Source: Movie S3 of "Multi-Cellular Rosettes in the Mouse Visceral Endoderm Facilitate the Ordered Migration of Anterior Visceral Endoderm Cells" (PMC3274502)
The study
The authors ask how cells are arranged and rearranged in the visceral endoderm (VE), the single-layered epithelium covering the egg-cylinder stage mouse embryo, while a subset of its cells, the anterior visceral endoderm (AVE), migrates. They combine fixed embryos, mutants, live imaging and a mathematical model.

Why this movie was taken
To follow individual VE cells during AVE migration. It shows a cultured Hex-GFP transgenic embryo by DIC (transmitted light), one of two such examples. Both panels show the same view: left without outlines, right with selected cell outlines, each colour following one cell. These colours are drawn on and are not fluorescence. The caption says Hex-GFP (green) marks AVE cells and that there is a 50 µm scale bar; neither is obvious in the first and last frames. Five focal planes were recorded per time point to determine outlines; because the embryo is strongly curved, only part of the surface is in focus. Frames are 15 min apart; the printed clock runs from 0h:00m to 3h:15m. Black corners are image edges.

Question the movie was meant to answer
Do the shapes, positions and mutual contacts of the outlined VE cells change over time, and if so, how?

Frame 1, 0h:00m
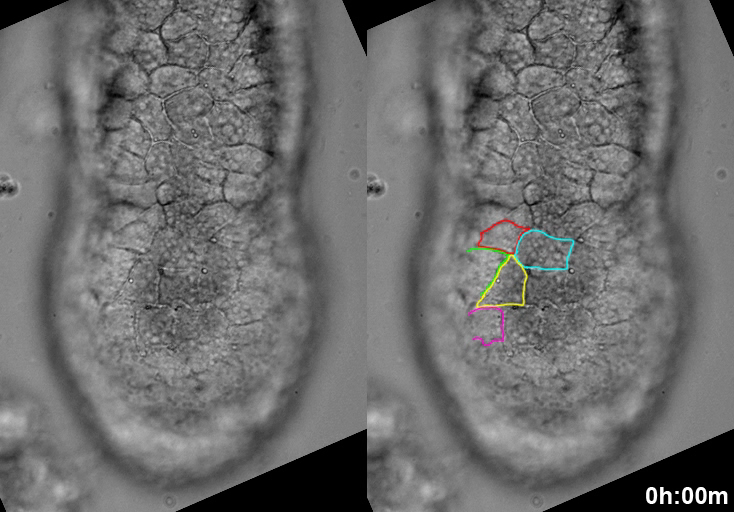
The visceral endoderm (VE) is a single-layered absorptive epithelium wrapping the egg cylinder: epiblast lies beneath it distally, extraembryonic ectoderm proximally. From other work, AVE cells are induced near the distal tip, migrate proximally in a few hours and stop near the boundary between those two tissues. They secrete Nodal antagonists such as Cer1 and Lefty1, and the Wnt antagonist DKK1 (PMC4216468), which help set the anterior. They move within a sheet that keeps its junctions, so their neighbours must deform, be carried along or exchange contacts. The experiment follows individual cells to tell these apart.

The embryo stands with its distal tip down. Proximal VE cells are sharply bounded and packed with vesicles, as expected of absorptive endoderm. Below the slight waist, probably near the epiblast–extraembryonic boundary, the VE covers the bulging distal half, where borders are fainter.

Five cells are traced just distal to the waist, two of them incompletely where the surface curves away. Four converge almost at one point: two proximal cells, a tapered cell below them and its lateral neighbour. The fifth abuts the tapered cell's distal edge. Such a near-fourfold vertex could precede a neighbour exchange or be stable; one frame cannot say. Without visible Hex-GFP, I cannot assign AVE identity or detect migration yet.

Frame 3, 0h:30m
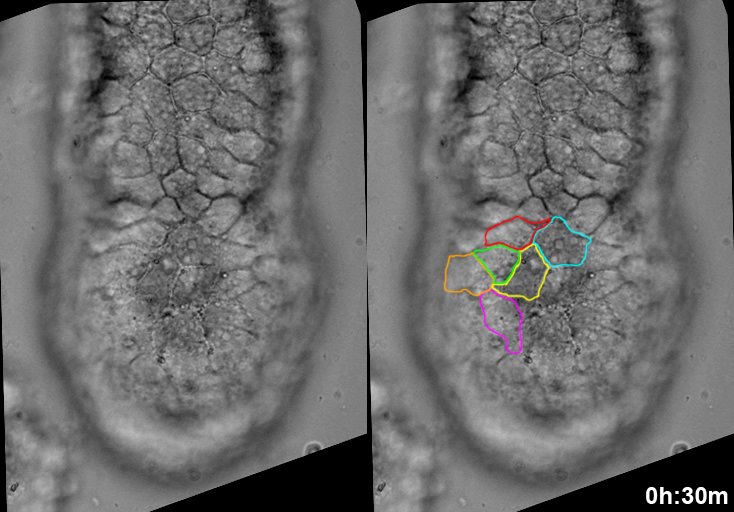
The traced VE cells are reshaping within a continuous sheet, and their shared junctions are being remodelled over tens of minutes. The tapered cell loses its pointed proximal end and becomes a broader polygon, while the near-fourfold vertex begins to resolve: this cell now appears to share a short edge with the more lateral proximal cell, separating its lateral neighbour from the other proximal cell. That resembles the late phase of a neighbour exchange, but the new edge is short and could still reverse. Beside them, a newly traced, more lateral cell first runs along the tapered cell's lower flank, then meets it almost at a point as the lateral neighbour lies between them. The distal cell lengthens and narrows distally while staying adjacent.

Actomyosin tension on shrinking junctions probably drives such changes, though DIC cannot show it. All the cells shift together and lateral cells come into view, suggesting embryo rolling, so I see no clear directed migration. No gap opens between cells.

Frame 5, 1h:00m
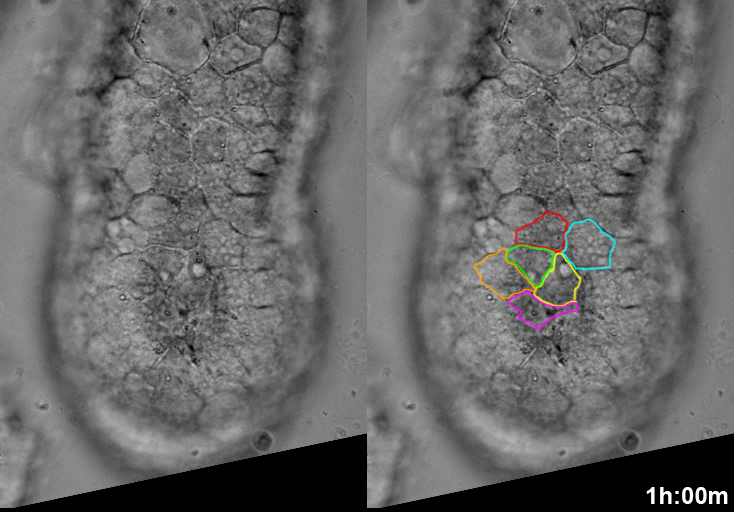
The VE cells keep reshaping, but the group exchanges few contacts. The most marked change is in the distal cell: from narrow and elongated proximodistally, it broadens by 0h:45m and by 1h:00m lies flattened crosswise beneath the tapered cell, extending a thin arm along that cell's distal edge. Its contact there about doubles, from roughly half of the edge to nearly all of it, probably by junction lengthening at an existing neighbour; its borders are indistinct in DIC, so the arm's exact shape is less certain.

The proximal vertex does not complete an exchange. The tapered cell narrows again toward it, and its short edge with the first, more lateral proximal cell shrinks to about half its length at 0h:30m instead of growing, so the four cells still nearly converge. A near-fourfold vertex whose small edges lengthen and shorten now fits better than an exchange in its late phase. The lateral neighbour keeps its long borders with both the tapered cell and the more lateral cell, so the core of the group is still held by stable junctions.

The group stays just distal to the waist, shifting sideways together as the embryo seems to roll, with no clear proximal migration.

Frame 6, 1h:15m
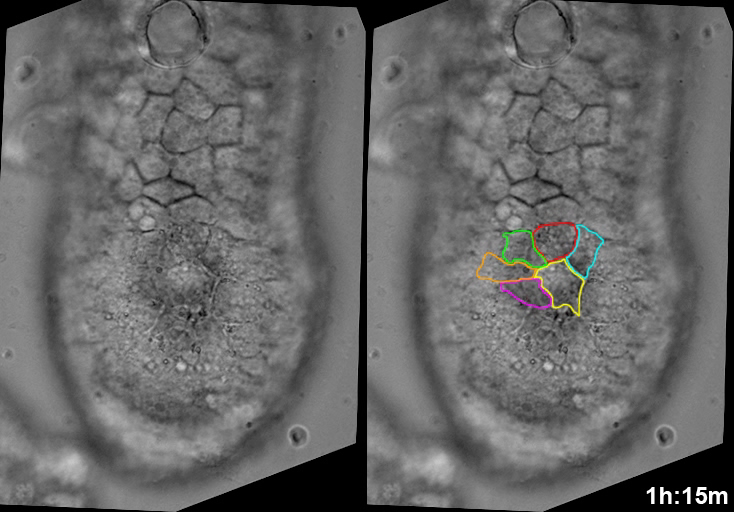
The VE cells now collapse one of their longest shared junctions, within an unbroken sheet. The border between the tapered cell and its lateral neighbour, almost constant over the first hour, shortens to about a third within 15 minutes. Its two ends are thus drawn together, and the cells at either end approach each other: the more lateral cell gains a small edge on the tapered cell distally, while the first proximal cell presses a longer edge on it proximally, about twice that at 1h:00m. The tapered cell loses its narrow proximal tip but keeps a long border with the second proximal cell. The lateral neighbour is now clearly separated from that second proximal cell and lies beside the first rather than beneath it.

The distal cell withdraws its arm and lies mostly beneath the more lateral cell, still lining the tapered cell's flank. Junction shortening under actomyosin tension could explain the collapse, and so could compression by neighbours; DIC reports neither.

The view has tilted or refocused, so apparent areas are unreliable, and contacts could differ with depth. Proximal migration remains undemonstrated.

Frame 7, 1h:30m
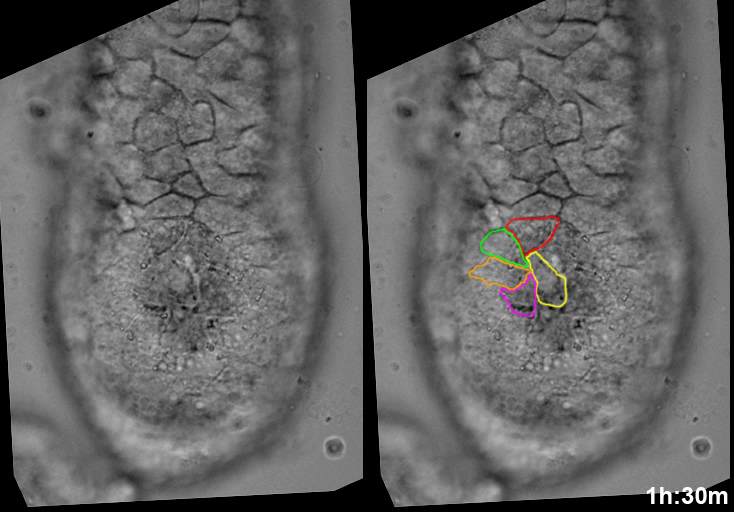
The traced VE cells are gathering toward a common point, so the group is becoming rosette-like while the sheet stays closed. The border between the tapered cell and its lateral neighbour, already short at 1h:15m, closes to near a point, completing its collapse in about 30 minutes. The tapered cell narrows into a proximodistal oval, and the first proximal cell becomes a distally pointed wedge that meets it only along a short edge, somewhat shorter than before. The lateral neighbour and more lateral cell also wedge inward, ending on short stretches of the tapered cell's flank. The distal cell swings from crosswise to upright, its narrow tip joining the cluster and its side lining the tapered cell.

Five cells now nearly converge along a short line. In other epithelia, rosettes form when several linked junctions shorten together, often under actomyosin tension, and can resolve into new neighbour arrangements; that is a guess here. The second proximal cell is no longer traced, so its contacts are unknown. The view has also turned, leaving exact vertex geometry and proximal migration uncertain.

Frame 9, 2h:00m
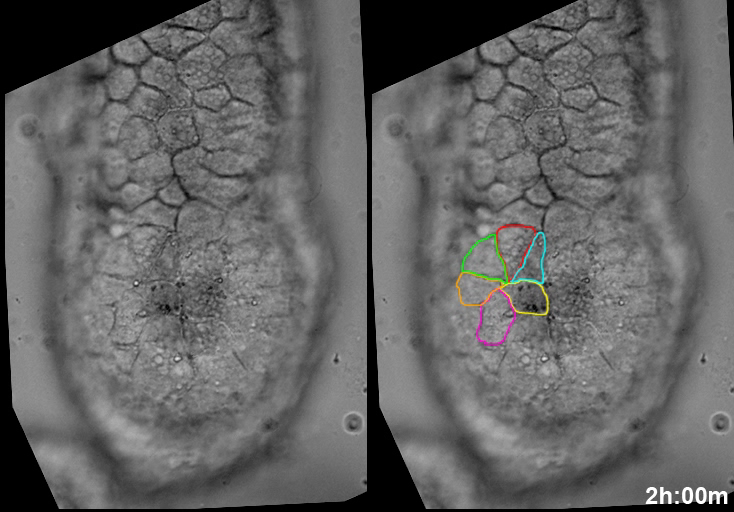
The traced VE cells now form a clearer rosette, with six cells meeting at or very near one point, and it holds for the whole interval. The second proximal cell, traced again by 1h:45m, wedges between the first proximal and tapered cells. It keeps a broad border with the tapered cell, whose contact with the first proximal cell stays close to a point.

The centre holds while the cells around it reshape. The tapered cell changes from upright to broad and crosswise, with one corner at the centre. The second proximal cell narrows into a proximodistal wedge, and the distal cell widens, its tip just short of the centre.

Persistence suggests either balanced tension at the hub or slow resolution. Such a hub probably lets cells deform and shift without breaking the epithelium, though DIC cannot test this. The embryo is still turning, so area changes are uncertain, and the group remains just distal to the waist with no clear migration.

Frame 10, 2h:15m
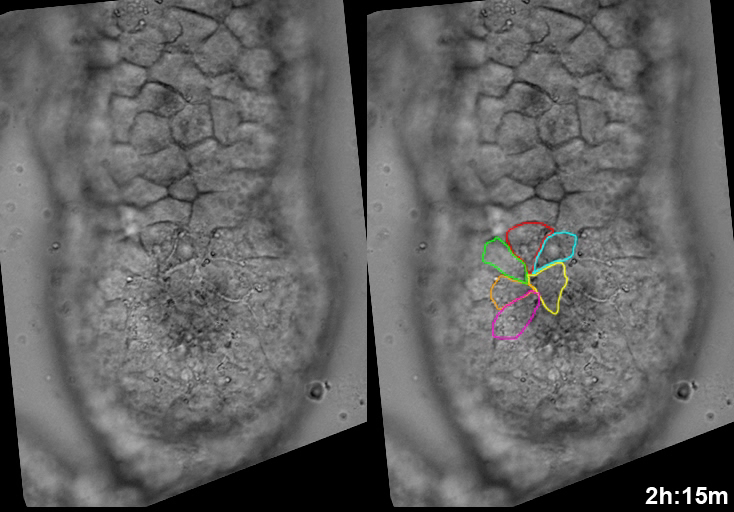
The rosette persists, now at least 45 min after these cells first gathered, but its centre is loosening from a point into a short line. The lateral neighbour, more lateral cell and distal cell now end along the tapered cell's inner flank, while the first proximal cell still reaches its upper corner. Order round the hub is unchanged, so no neighbour exchange has finished.

Around it the cells deform strongly. The tapered cell swings from crosswise to upright and narrows distally, the lateral neighbour thins into an oblique wedge, and the second proximal cell broadens outward, keeping its long border with the tapered cell. The distal cell's tip now reaches the hub, but its side contact with the tapered cell shrinks to about half, while its border with the more lateral cell lengthens. The diverging outer edges are probably filled by untraced cells, since the sheet shows no break.

A stretching hub could be starting to resolve, or merely shearing as the embryo turns. The group remains just distal to the waist.

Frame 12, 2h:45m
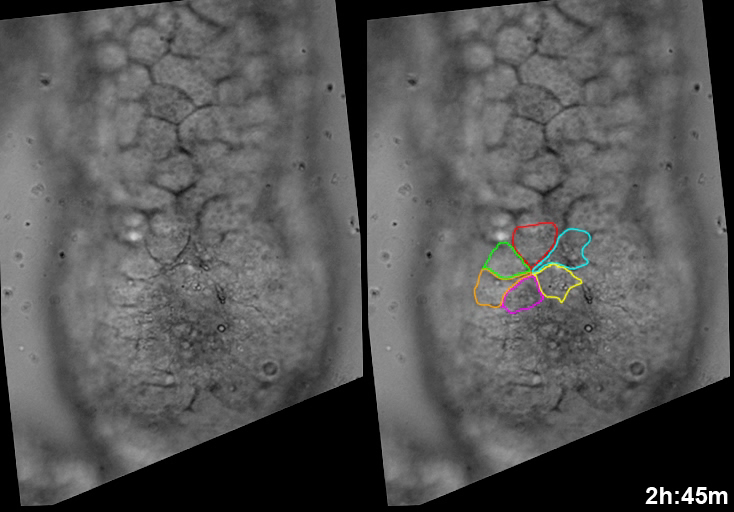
The rosette opens briefly and then closes again. At 2h:30m the more lateral cell stops short of the centre, and the lateral neighbour and distal cell share a border there, about half the distal cell's width. Five cells still meet near one point, with a narrow extension of the second proximal cell keeping the lateral neighbour off the tapered cell. By 2h:45m that new border is gone: the more lateral cell reaches the hub again through a thin extension, and all six VE cells meet at or very near one point, in the same order, about 75 min after the cluster first formed. Either the exchange began and reversed within 15 minutes, or so thin a process was missed at 2h:30m; DIC borders here are too faint to decide.

Around this hub the cells keep deforming. The distal cell shortens into a compact block and regains a longer side contact with the tapered cell, which rounds up and then lies crosswise. The lateral neighbour becomes a broader wedge. Tilt alone would not easily explain such different changes in adjacent cells.

Cells probably keep their junctions anchored near the hub while their outer edges yield, with small contacts at the centre able to flicker. The group remains just distal to the waist, with no demonstrable proximal migration.

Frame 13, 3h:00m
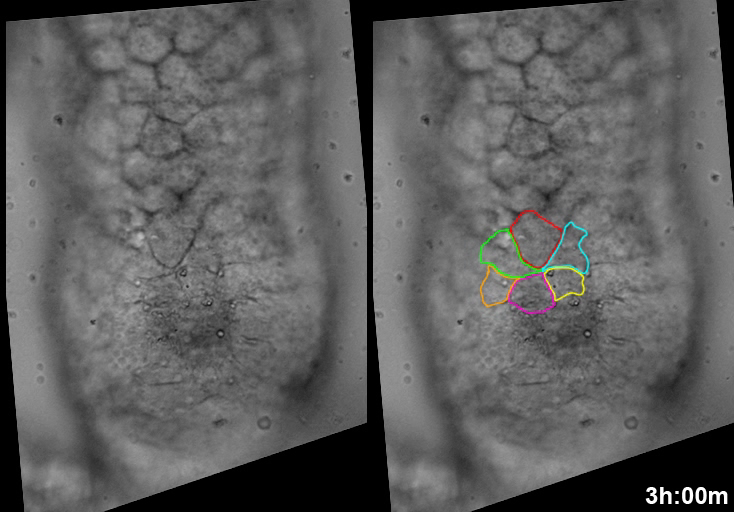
The rosette partly opens a second time, as one VE cell leaves the hub and two others gain contact. The more lateral cell withdraws the thin extension that reached the centre at 2h:45m. In its place, the lateral neighbour and distal cell meet along a border about as long as the one they shared at 2h:30m, which separates the more lateral cell from the tapered cell it had touched earlier. The other five cells still converge at or near the hub, though the first proximal cell broadens, and its blunted tip stops just short, with a sliver of the lateral neighbour beneath it.

The same pair of cells thus gains contact at the same place as before, within an unbroken sheet. That repeat suggests a particular weak link in the rosette, the narrow process of the more lateral cell, rather than a random rearrangement. One junction may shorten to a point before another grows out, perhaps under actomyosin tension, but the first opening was lost within 15 minutes and the focus has changed, so this is not yet a completed exchange. In other epithelia, vertices of four or more cells often restore the original junction (PMC11500814). Proximal migration remains undemonstrated.

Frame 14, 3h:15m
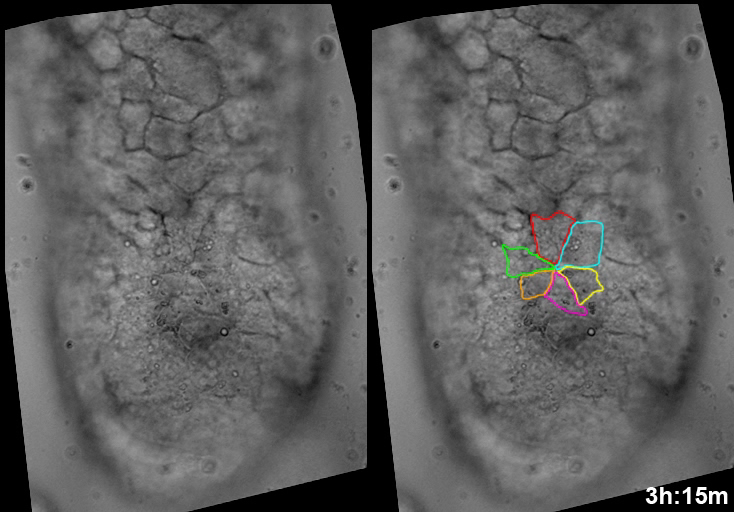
The rosette closes again instead of resolving: all six VE cells meet at or very near one point, in the order they held before. The more lateral cell regains the hub along its whole upper edge, and the lateral neighbour–distal cell border is gone, so the opening at 3h:00m, like that at 2h:30m, either reversed within 15 minutes or was a focus effect.

The cells still reshape around this centre. The lateral neighbour thins to a wedge, and its long border with the first proximal cell shrinks to about half, leaving only the part nearest the hub. Untraced cells probably fill the space opening between them, since the sheet shows no break. The distal cell becomes an oblique strip along the tapered cell's flank, while the second proximal cell broadens.

Over the movie, then, shapes and border lengths change greatly, but a vertex of at least five cells persists for about 105 minutes once formed. From other work, VE cells over the epiblast change shape continuously and often exchange neighbours during AVE migration, whereas those over the extraembryonic ectoderm stay nearly static (PMC3042994). This hub probably lets cells deform while staying joined, though proximal migration and AVE identity remain undemonstrated here.

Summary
The visceral endoderm (VE) is a closed epithelium whose cells must accommodate AVE migration without parting. The traced cells, just distal to the waist, reshape and remodel junctions. For the first hour the lateral neighbour and tapered cell share a long, nearly constant border that links two crowded vertices: four cells nearly meet at its proximal end, and the more lateral and distal cells come close at its distal end. That border shortens to about a third by 1h:15m and to near a point by 1h:30m, when five cells nearly converge. Six form a clear rosette by 1h:45m–2h:00m. The centre stretches at 2h:15m, then appears to open at 2h:30m and again at 3h:00m, each time between the same two cells, and closes at 2h:45m and 3h:15m, with cyclic order preserved. Meanwhile the tapered, distal and second proximal cells change shape markedly, and no gap in the sheet is evident. Junctional actomyosin may drive this, but neither it nor Hex-GFP is visible.

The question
Partly answered. Cell shapes clearly change (compare the distal cell at 0h:30m, 1h:00m, 2h:00m and 3h:15m). Contacts change too: the long border between tapered cell and lateral neighbour collapses between 1h:00m and 1h:30m and never regrows. No lasting new border replaces it, so this is convergence into a rosette rather than a completed neighbour exchange; the lateral neighbour and distal cell gain contact at 2h:30m and 3h:00m but lose it by the next frame. Relative positions shift as the cells fan around the hub, while sideways shifts of the group are largely shared with the waist cells, so embryo turning hides net movement. Curvature, focus and drawn outlines limit precision, and AVE identity and migration cannot be judged.

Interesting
1. The rosette seems to form by rapid collapse of one border linking two crowded vertices, stable for an hour and then lost in about 30 minutes. This could be active contraction or passive compression by migrating neighbours. Confidence is moderate, since the view also tilts at 1h:15m. Live membrane and myosin reporters, with laser cuts of the shrinking border, would separate them.

2. The multicellular vertex lasts about 105 minutes, longer than the 15–40 minutes cited for Drosophila axis elongation (PMC11500814), while openings reverse within 15 minutes. Persistence is fairly certain; the openings are less so, since the more lateral cell's process is thin and focus changes. It might buffer strain and keep movement orderly, as modelling suggests, and in embryos expressing a Celsr1 fragment rosettes are much reduced and AVE cells more dispersed (PMC4216468). Those embryos also have altered planar polarity, so this is not proof. Faster 3D imaging with ZO-1 or E-cadherin reporters, and disrupting single rosettes locally, would test it.

3. Proximal VE cells look sharply bounded and polygonal, whereas distal borders are fainter. In other embryos, VE over the extraembryonic ectoderm is nearly static with an apical F-actin shroud, whereas VE over the epiblast has cortical actin rings and exchanges neighbours (PMC3042994). The contrast here may reflect that boundary. Confidence is low for this movie, because curvature and focus could explain it and proximal cells were not traced. Tracking both regions with a membrane marker, and measuring junction recoil, would test it.

